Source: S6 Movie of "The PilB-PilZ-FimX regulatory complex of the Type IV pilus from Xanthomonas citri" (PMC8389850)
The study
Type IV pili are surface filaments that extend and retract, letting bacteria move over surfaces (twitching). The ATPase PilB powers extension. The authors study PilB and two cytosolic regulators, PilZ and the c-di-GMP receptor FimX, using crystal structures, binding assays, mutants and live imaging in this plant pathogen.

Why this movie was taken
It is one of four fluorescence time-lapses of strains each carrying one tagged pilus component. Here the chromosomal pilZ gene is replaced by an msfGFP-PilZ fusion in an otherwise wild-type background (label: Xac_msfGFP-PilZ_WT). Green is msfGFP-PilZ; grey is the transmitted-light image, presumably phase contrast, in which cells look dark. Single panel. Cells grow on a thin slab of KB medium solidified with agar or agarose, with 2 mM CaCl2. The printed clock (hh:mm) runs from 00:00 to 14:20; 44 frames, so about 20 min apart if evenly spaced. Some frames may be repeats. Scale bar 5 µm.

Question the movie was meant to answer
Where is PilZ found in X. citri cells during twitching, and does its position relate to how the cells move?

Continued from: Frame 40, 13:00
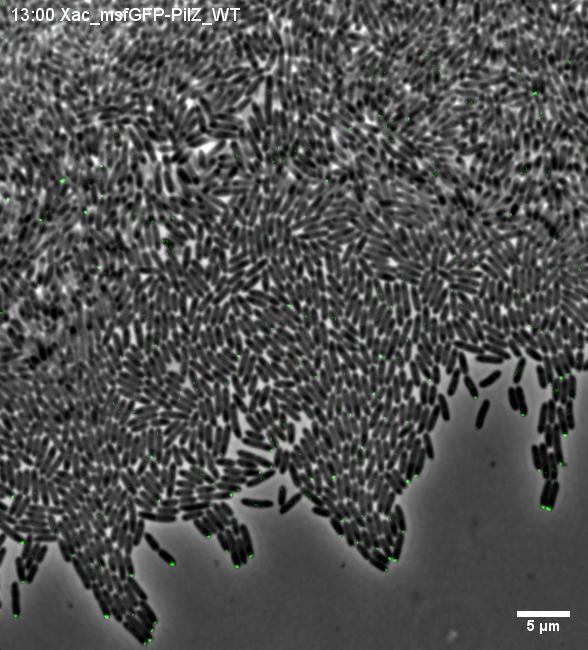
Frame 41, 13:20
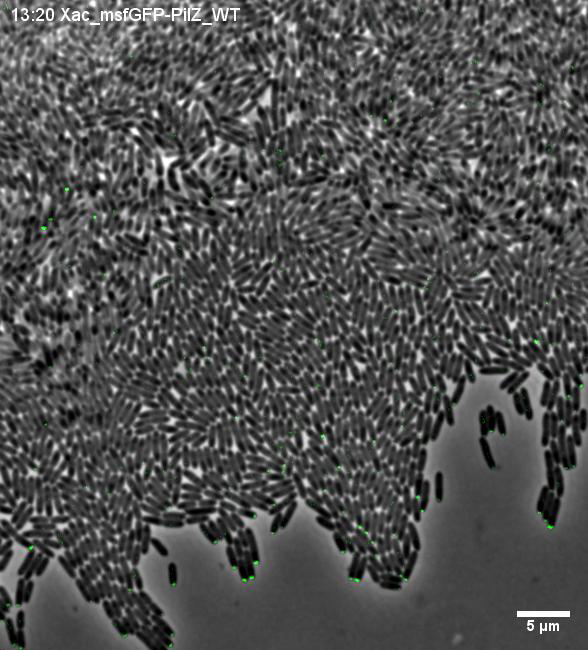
The merged wedge is slowing as its tip splays, while small groups in the notch beside it set off with PilZ at their leading poles. The wedge's point has broadened into a blunt front several micrometres wide that gained only about 1.5 µm, allowing for drift. A pair with outward msfGFP-PilZ foci juts from one side, while other tip cells lie across the path. Pulling in divergent directions probably dissipates their traction, as I suggested for the earlier splayed raft.

In the notch, loose cells regrouped as an outward-pointing trio with foci at two leading ends. The cell ahead of them, probably the unmarked one from 13:00, gained over 3 µm and now shows a faint leading focus. A nearby pair lost its focus and stayed put.

The end-to-end pair beside the far-left lobe has separated, supporting division; its outer cell turned outward with the focus at its new leading end. The right-hand tip kept its foci but gained only about 1.5 µm.

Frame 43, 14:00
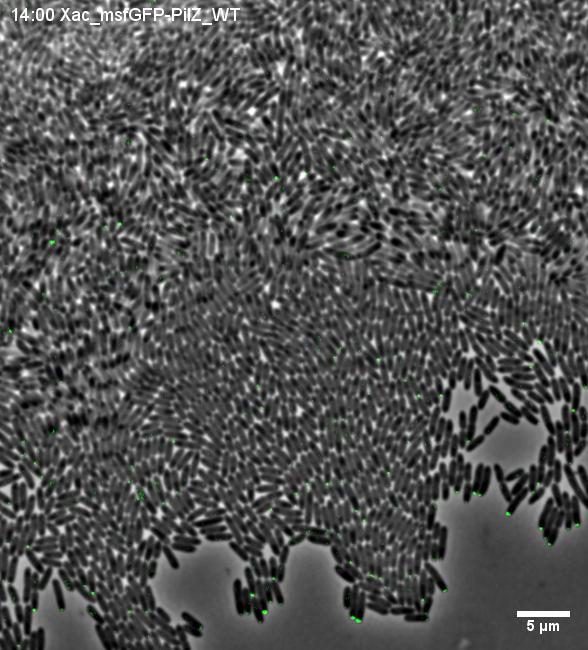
Cells from both sides have bridged the notch between the wedge and the right-hand raft, enclosing bare agar. By 13:40 the trio had dispersed and cells from the raft's flank were entering at mixed angles. By 14:00 a chain of cells spans the gap, with several outward-pointing cells in a row beside the wedge. Some carry msfGFP-PilZ foci toward open agar, and another leading cell has a bright focus. Patchy packing around bare agar fits pili pulling on agar and neighbours better than pushing alone, though I cannot trace each cell.

At the wedge's corner, what is probably the same focus-bearing pair gained about 3.5 µm. The blunt tip, with cells still lying across it, gained nearly 3 µm, so the slowdown at 13:20 did not become a stall. The second lobe also moved about 3.5 µm, mostly after 13:40, with leading foci. The right-hand tip gained only about 1 µm despite its foci.

The outer daughter beside the far-left lobe probably advanced over 4 µm toward its marked pole, then joined a neighbour at the lobe's flank.

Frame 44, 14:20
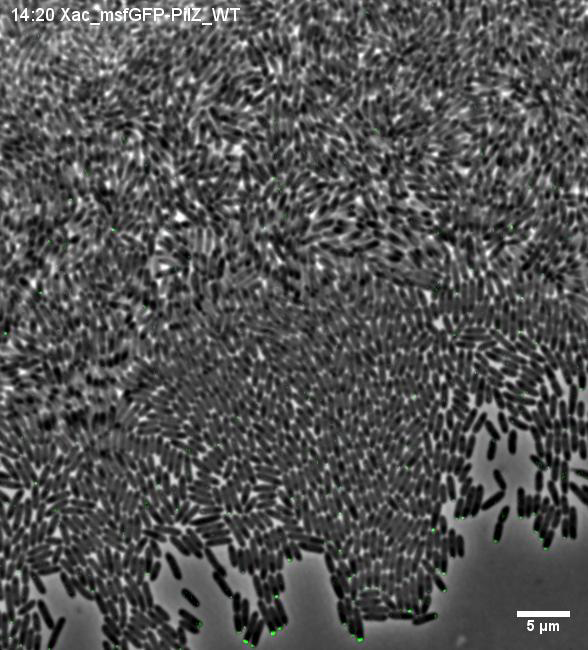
The bridge across the notch has broken, and a PilZ-marked cell has left it in the direction its focus pointed. Probably the same leading cell as at 14:00, it moved nearly 3 µm outward with msfGFP-PilZ at its front and now appears as an end-to-end pair, perhaps dividing. The enclosed agar reopened behind it, which fits pulling better than growth pressure. The outward-pointing row beside the wedge gained about 2 µm with foci at its leading ends.

The wedge's tip shows the same contrast: the focus-bearing pair at one corner advanced nearly 2 µm, while the cells lying across the front barely moved. The second lobe also gained about 2 µm as its tip split into two groups, each with leading foci. The right-hand tip kept its foci but gained under 1 µm.

The movie therefore ends with PilZ concentrated at leading poles and predicting direction better than speed. It cannot show whether PilZ causes movement, since neither pili nor PilB are visible.

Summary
*Xanthomonas citri* twitches by extending pili with PilB, attaching them and retracting them; PilZ, which binds both PilB and FimX in this species [PMC5595344], is thought to regulate extension with FimX. The patch was almost empty at 00:00. By 03:40 a cohesive front had entered, with msfGFP-PilZ gathered at the outward poles of many edge cells. By 07:00 the front had split into aligned rafts whose leaders carried most of the clear foci. From 07:40 rafts thinned, turned, broke apart and rejoined. Between 08:40 and 11:40 small groups and single cells left the margin, loose cells changed heading between frames, and bare agar opened and closed behind them. The small packet and central raft fused into one wedge by 12:40, which slowed at 13:20 as its tip splayed. By 14:20 cells filled most of the view, with foci still at outward tips. Growth supplied cells and probably some push, but thinning rafts and reopened gaps suggest that pili did much of the moving. The pili themselves were not visible.

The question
Discernible PilZ sits mainly in compact polar foci, most often at the ends of edge cells facing open agar (08:40, 12:20, 14:20). Its position relates to heading: groups and a few probable single cells moved toward their marked poles (09:20–09:40, 10:00–11:00, 14:00–14:20). This resembles *Pseudomonas aeruginosa*, where FimX marks the leading pole of most moving cells [PMC5595344]. It predicts speed poorly. Stretches of margin with a focus advanced a median of about 1.3 µm in 20 min against 1.0 µm without; the marked ones gained under 0.5 µm less often (19% against 36%), but brighter foci did not go with faster advance, and some marked tips stalled (far-left lobe, 11:20–11:40). Foci also come and go: a probable single cell lost its focus while travelling about 4 µm toward its marked pole and showed it again 20 min later (10:00–10:40). The movie answers the location part fairly clearly and the movement part only partly. Sampling every 20 min limits tracking, faint pools may fall below display, and one wild-type strain cannot show cause.

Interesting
First, clear foci are concentrated at the colony edge: about 5–8 per 100 µm² within 3 µm of open agar, and under 2 beyond 8 µm. Contact with open agar, or local c-di-GMP levels, might control PilZ assembly. The companion PilB movie shows a similar edge pattern, while the FimX movie shows many more interior foci, so focus and stacking alone need not hide them, though brightness and display differ between strains. I am moderately sure of the pattern. Confocal imaging with a c-di-GMP reporter, and in a *fimX* mutant, would test this.

Second, foci often persist through stalls, and splayed tips often slow down. PilZ may mark a pole ready to extend pili, while alignment among neighbours determines net traction. I am fairly sure of the persistence at raft tips, but the explanation is a guess. Labelled pili, imaged every few seconds with PilZ and PilB, would show whether stalled poles still extend and retract.

Third, a probable daughter cell beside the far-left lobe (13:20–14:00) kept a focus at its outward pole after division and moved that way, so polarity may be inherited. This is one uncertain lineage. Tracking many divisions at one-minute intervals would show whether PilZ favours old or new poles.

